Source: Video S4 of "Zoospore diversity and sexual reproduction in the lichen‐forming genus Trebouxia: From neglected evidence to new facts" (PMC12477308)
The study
The authors grow axenic cultures of four species of Trebouxia, unicellular green algae that live as lichen photobionts, and study their flagellate cells by live light microscopy, scanning electron microscopy and a search for genes in genomes. Zoospores are flagellate, wall-less cells formed inside large mother cells called zoosporangia.

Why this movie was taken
It is part of the basic description of zoospores in live, unfixed material. The species is T. vagua, isolated from the lichen Bagliettoa marmorea. After 3 weeks on solid Trebouxia medium, cells were suspended in Bold's Basal Medium and 5 µL was placed on a thin agar layer of the same medium on a slide, without coverslip, at 20 °C. Single panel, transmitted light, colour camera; no stain or fluorescent marker, so colours are those seen by the camera. The scale bar reads 200 pixels; its length in µm, the frame interval and the duration are not given.

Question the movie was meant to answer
What do zoospores and their mother cells do in live culture, and what shape and movement do the zoospores have?

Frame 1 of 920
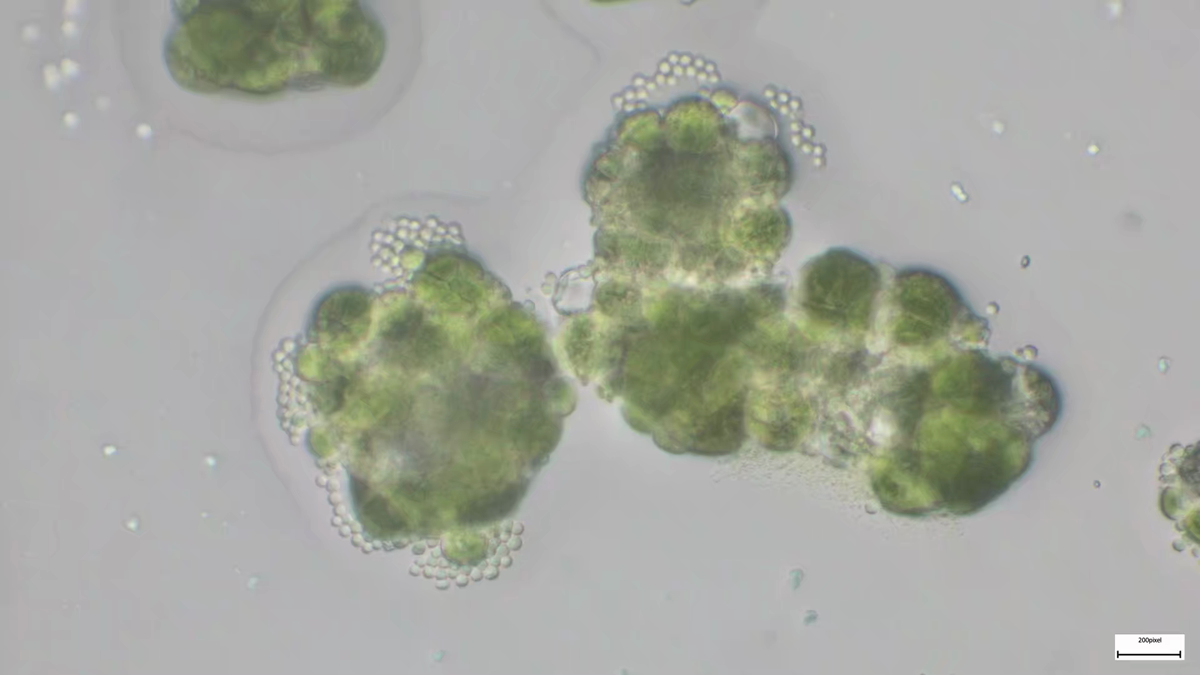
Trebouxia vagua is a unicellular green alga in which each walled cell carries a large chloroplast and reproduces by dividing its protoplast many times inside the mother wall. From other work on the genus, the daughters may become walled, non-motile spores (aplanospores or autospores) or naked biflagellate zoospores, which leave through the opened wall, swim, then settle, lose their flagella and build a wall. Moving cells from solid medium into a liquid film often favours zoospore production. The movie probes what mother cells and zoospores do alive, and how the zoospores are shaped and move.

The colony is now a set of dense clumps of mixed stages. Large, deep green cells, some with faint internal lines suggesting a divided protoplast, are candidate sporangia. A clear, empty-looking sphere beside the central clump is probably a discharged mother wall. Many small, round, pale cells of uniform size crowd the clump margins, so they are probably daughter cells already released; their thin bodies would absorb little light. They could be zoospores that have rounded up or not yet dispersed, or non-motile spores. No flagella are resolved, and a single frame cannot show swimming, so motility must decide. The faint outline around the left clump may be mucilage or the edge of its liquid film.

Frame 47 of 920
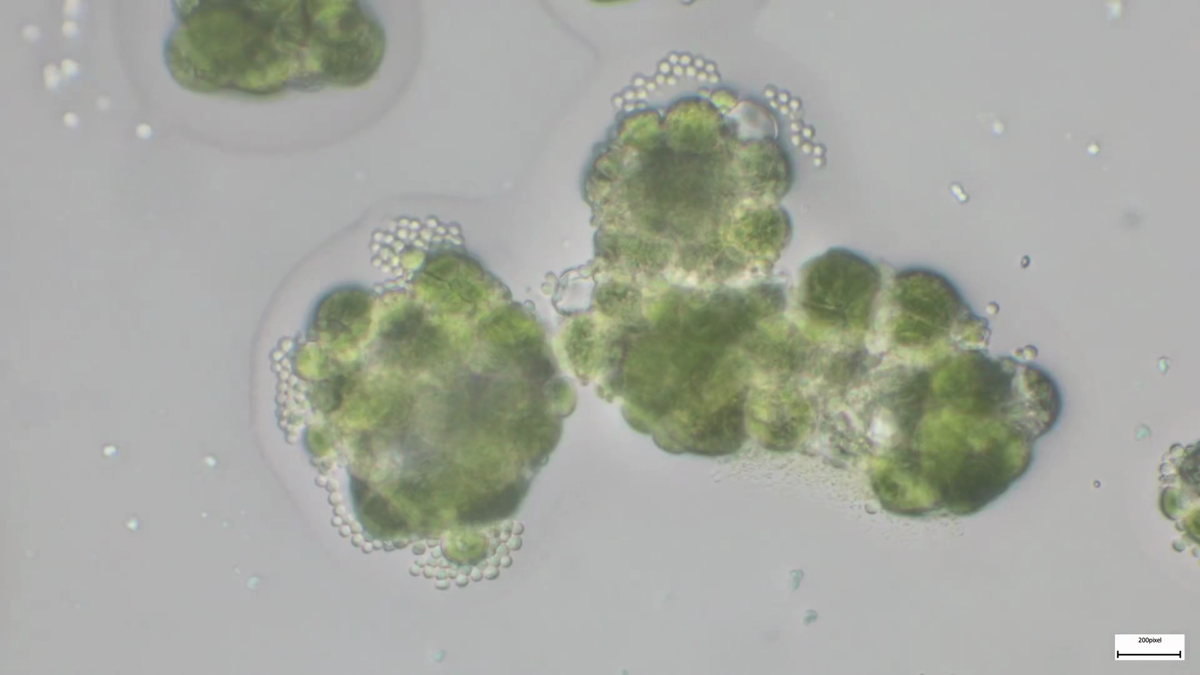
The left clump is already being strained from within on its outer flank, while the rest of the colony is at rest: no mother cell opens, and no zoospore visibly swims. The upper group of pale daughter cells, the green cells beside it and the surrounding film or mucilage edge move outward together by only a small fraction of a daughter-cell diameter. The lower chain and the other clumps do not move at all, so this is a local displacement and not drift of the clump or stage. Swelling mucilage, or water uptake by a mother cell, could supply the push.

The pale cells keep the same neighbours, whereas beating flagella would tend to jostle and reorder them. This favours their being non-motile for now: walled spores, zoospores that have settled, or zoospores not yet active. The large green cells keep their outlines and density, so any division or wall softening inside them is too slow or too subtle to show over this stretch.

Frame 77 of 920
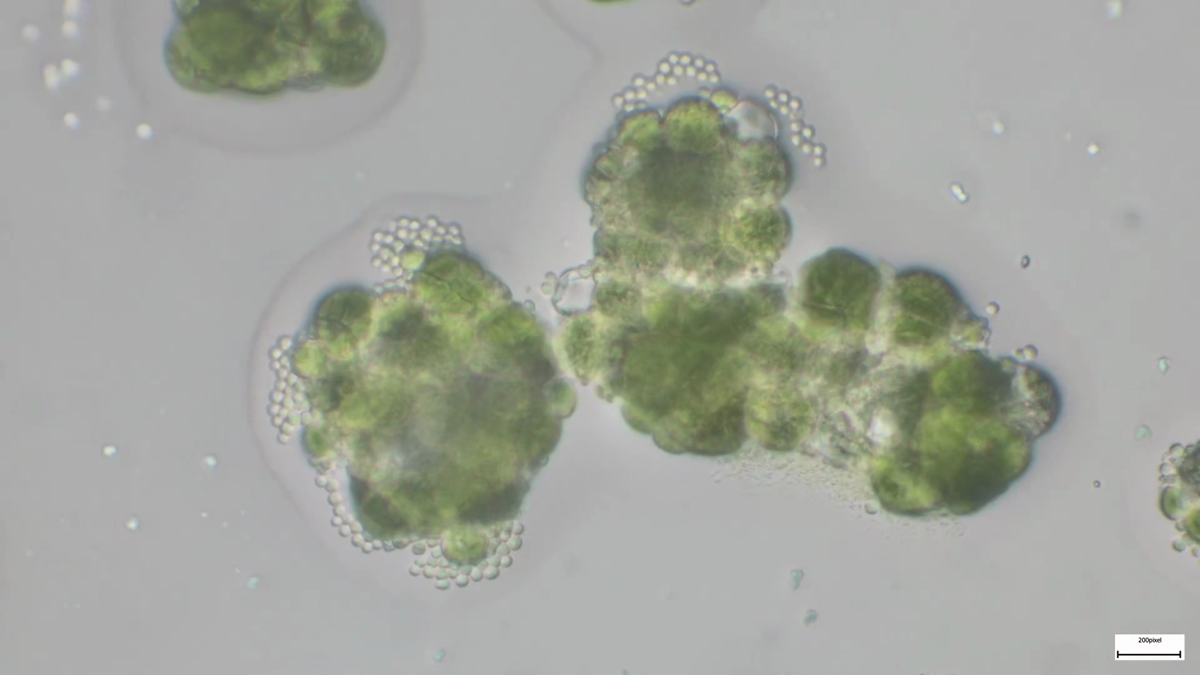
The left clump keeps bulging on its outer flank, probably because something within it is swelling or being pushed out. The upper group of pale daughter cells moves outward with the adjoining green cell, and the surrounding film or mucilage edge advances with it. Most of this is slow creep, but near frame 55 the middle of the pale group jumps outward within a couple of frames, as if held material had suddenly slipped. The lower chain and the scattered bodies on the agar hold still, so the push is local.

After the jump the pale group is broader, with more cells clear along its inner side. They could be daughters emerging from a hidden sporangium, or existing cells uncovered by the slip. Swelling mucilage, water uptake by a mother cell or movement inside a sporangium could each supply the push, but no opening wall is visible. The group moves as one and its cells keep their neighbours, so the pale cells are being carried and do not swim.

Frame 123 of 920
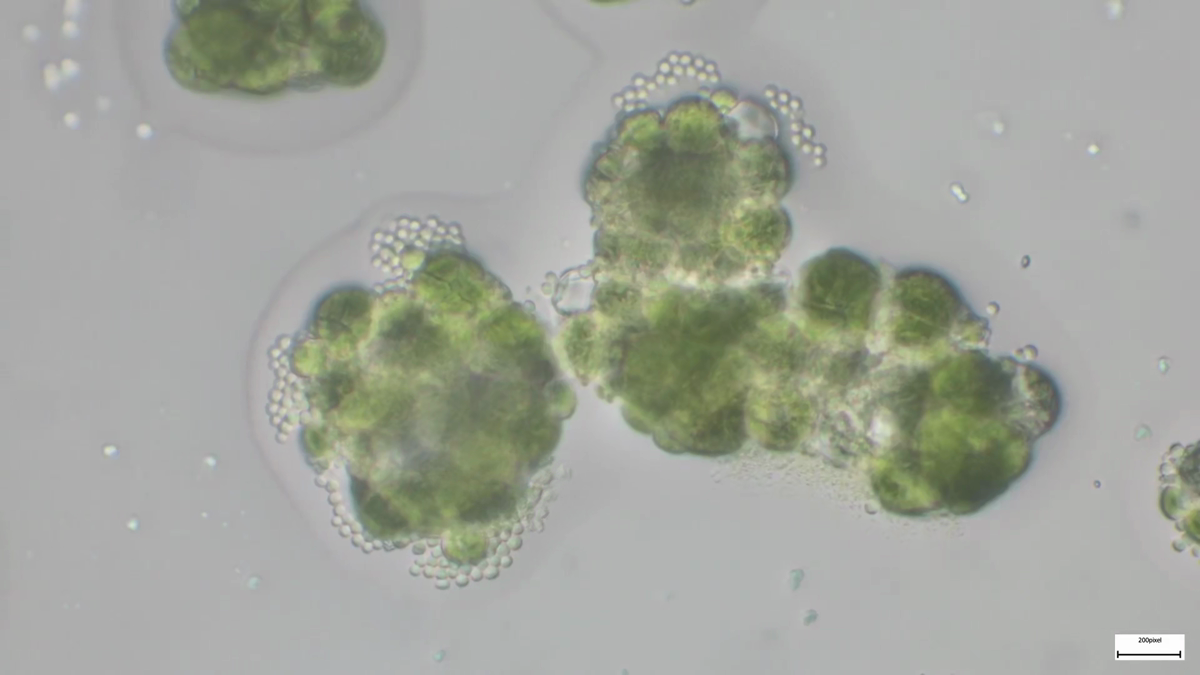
A sporangium hidden inside or beneath the left clump is probably discharging zoospores. From about frame 79, pale bodies that were not visible before slide out along its lower flank, on the side facing the gap between clumps. The first two or three appear together at the margin, and more follow until they form a loose fringe several cells deep beside the existing group around the lower green cell. The dark margin from which they come draws back and lightens, which fits a mother cell emptying, but its wall stays hidden.

The newcomers differ from the older pale cells from the start. They are fainter, their outlines shift between rounded, pointed and narrow within a few frames, and they change places individually, whereas the old daughters next to them stay round and fixed. That is what naked, wall-less cells with working flagella would do, although pushing by cells behind them may also move them and no flagella are resolved. None leaves the clump yet.

The upper pale group on the opposite flank, the adjoining green cell and the film edge creep slightly further outward, while the lower chain stays put.

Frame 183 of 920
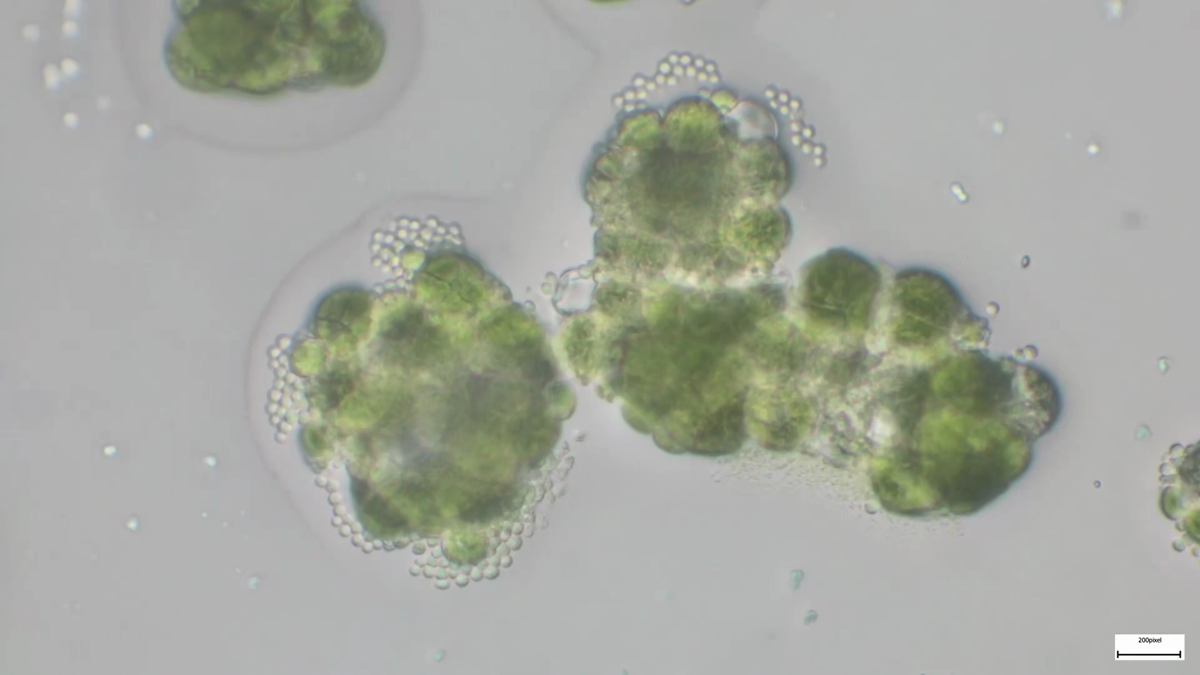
The newly released cells are now moving on their own, so they are almost certainly zoospores. One cell leaves the fringe and travels alone along the gap-facing flank of the left clump, covering about three cell diameters before it slows and hovers just off the margin. Others behind it slip past one another, and each changes between a round and a narrow or pointed outline within a few frames. The fringe grows longer and thicker, so more cells are probably still coming out. A focus adjustment partway through sharpens the whole field, but it cannot move single cells along the flank.

The older pale cells on the opposite flank keep the same neighbours and barely creep, as does the film edge. They therefore look settled or walled, and flow in the film is an unlikely driver. No flagella are resolved, and the opening of the mother cell remains hidden beneath the clump.

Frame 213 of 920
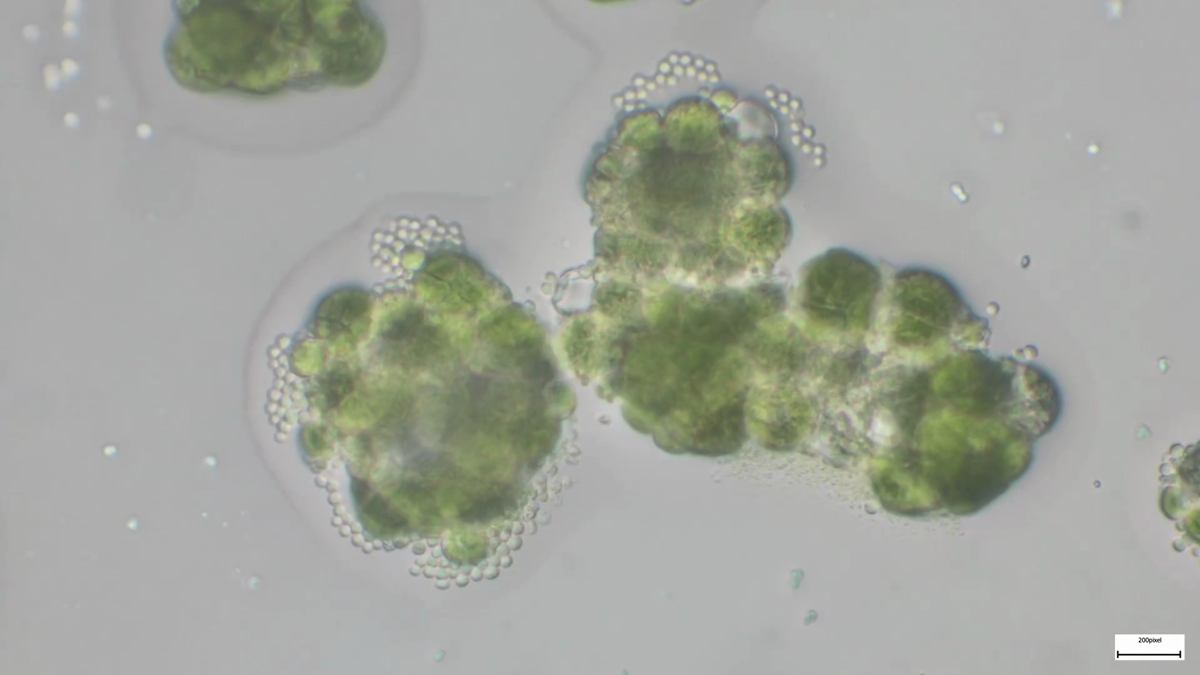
One zoospore has left the fringe and is exploring the gap by itself. It turns from a compact body to a thin sliver and back, moves toward the narrow end of the gap, and then hovers in mid-gap, away from both clumps. The rest of the batch stays crowded along the left clump's flank, where cells jostle, turn and extend further toward the gap's narrow end. A cell that leaves, turns and reverses while its neighbours stay behind is propelling itself; flow in the film would carry them together.

The older pale cells on the opposite flank keep the same neighbours and the film edge beside them barely moves, so the two groups behave quite differently. This supports the reading that the fresh batch are zoospores and the older daughters are settled or walled. No flagella are resolved, and further discharge cannot be separated from rearrangement of cells already out.

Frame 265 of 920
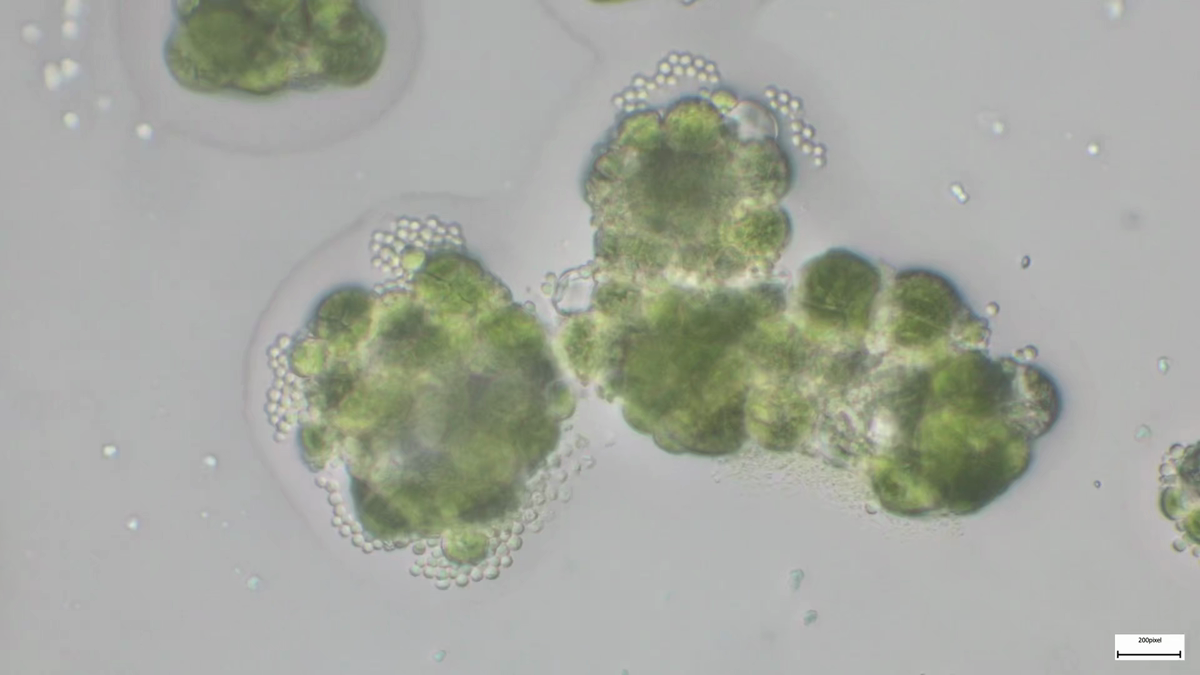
The zoospores are beginning to cross the gap. Early in the interval the cell that was hovering in mid-gap darts to the edge of the central clump, covering nearly a full cell diameter in two frames at its fastest, and is lost from view there. Others then leave the fringe singly, some showing a pointed end, and work outward into the gap, so the middle of the gap fills where it was nearly empty. Their rapid change between round and narrow outlines probably comes from a non-spherical body turning as it swims.

Most cells still hug the left clump's flank, and none runs out into the open medium below, so their swimming seems confined to the space around the clumps, perhaps by a thin liquid film. The older pale groups keep their neighbours, and the film edge beside them hardly moves, which argues against general flow. No flagella or opening wall are resolved.

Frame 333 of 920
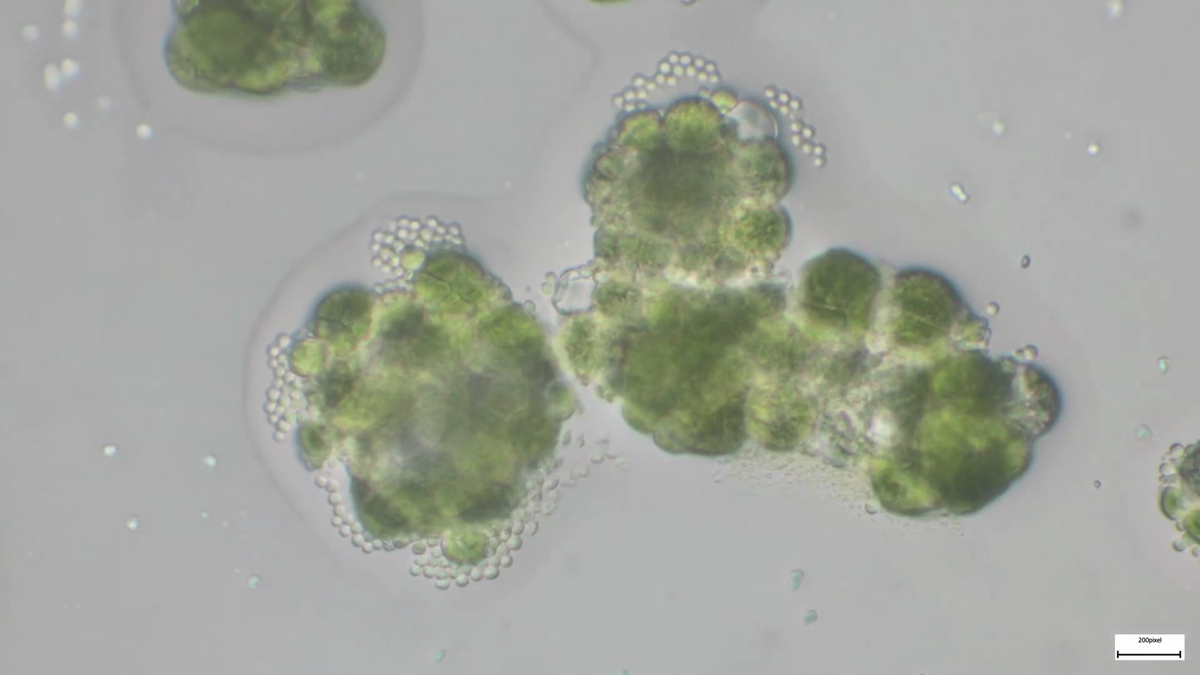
Zoospores now make repeated excursions across the gap. One crosses to the central clump's edge early in the interval, a slender cell then appears at the gap's narrow end, and after a short lull several more advance together but well spaced, so that by the end the middle of the gap holds more cells than at any time before. The same cells look round in one frame and narrow or pointed a few frames later. A round body that is thin from the side, turning as it swims, would look like this; blur could exaggerate the narrow profile but would not alternate in this way.

Each cell takes its own direction, so propulsion by flagella is much more likely than flow or pushing from behind, although the flagella themselves are not resolved.

On the opposite flank the older pale cells remain round and keep the same neighbours. The small green cell below them shifts slightly outward, probably because the clump is still being strained from within; it shows no wall opening.

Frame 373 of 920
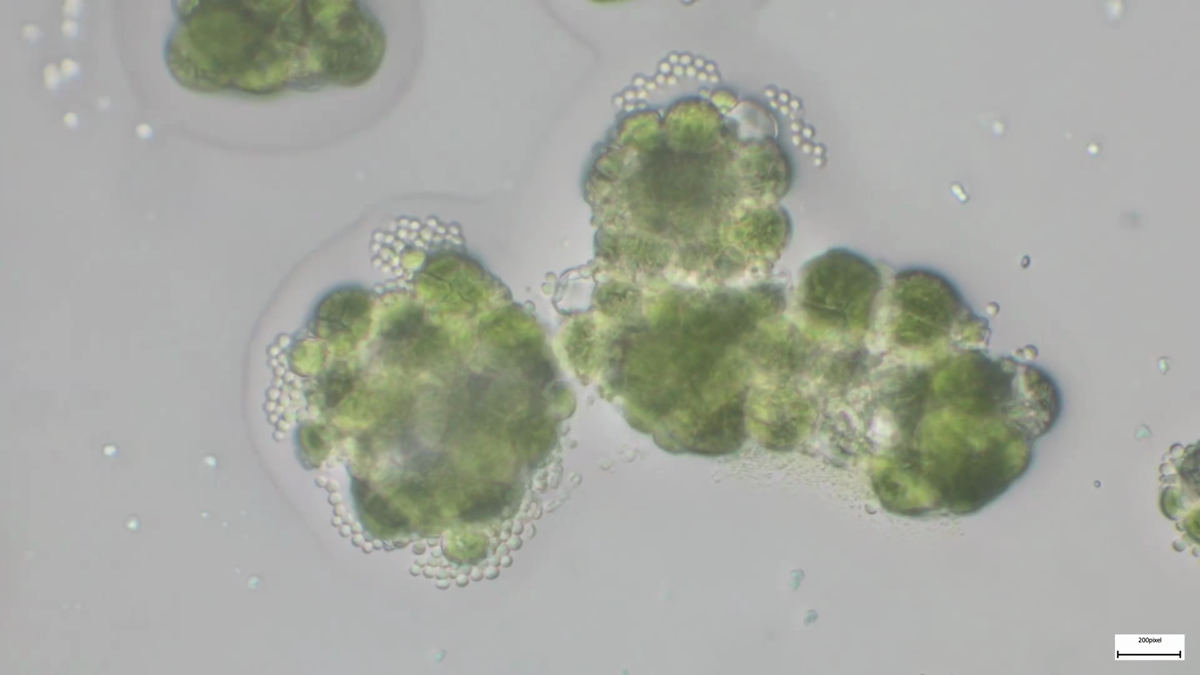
Zoospores now reach the underside of the central clump. From the start of this interval, several hold station or wander there, beyond the area reached before, while others shuttle between mid-gap, the gap's narrow end and the left clump's flank. Cells move in different directions at the same time and keep alternating between round and narrow outlines, as swimming, turning cells do and drifting ones would not. Their swimming stays close to the clumps; none heads into the open medium below.

The older pale cells on the opposite flank and the chain below them keep their neighbours and round outlines, so they remain good candidates for settled or walled cells. The green cells facing the gap shift very slightly outward, probably from continued rearrangement inside the clump; no sporangium wall visibly opens. The granular band along the central clump's lower margin consists of particles much smaller than the daughters and does not move, so it is more likely residue than another batch of daughters.

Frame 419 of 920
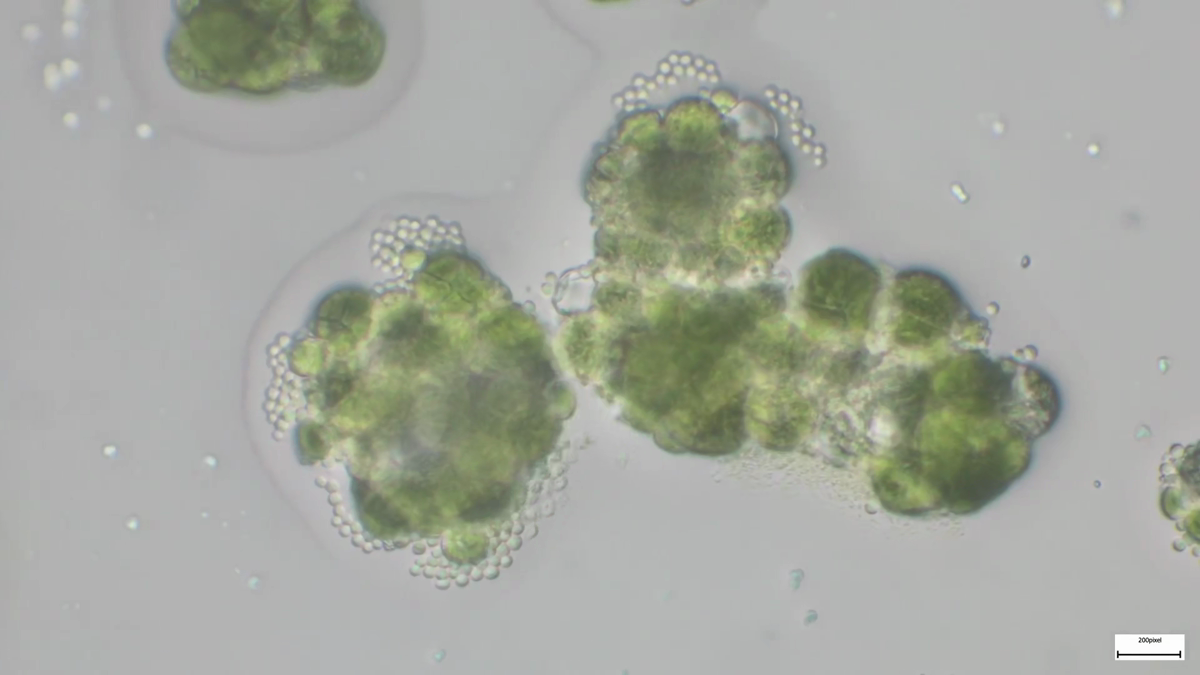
The zoospores have mostly left the middle of the gap. The cells that were wandering between the left clump and the central clump's underside leave one by one, some toward the central clump's edge and the gap's narrow end, until few remain in open view. The fringe along the left clump's flank stays crowded and restless. A steady push from emerging cells or swelling mucilage would not empty the leading zone, so this fits swimmers that come and go. Those out of sight have probably slipped beneath a clump or left the focal plane.

The older pale cells on the outer flank keep their neighbours and round outlines, as expected of settled or walled cells. The small green cell between their two groups shifts slightly and its lower edge draws in, probably by tilting as the clump rearranges, since nothing leaves it. The film edge barely advances, so outward swelling there has nearly stopped.

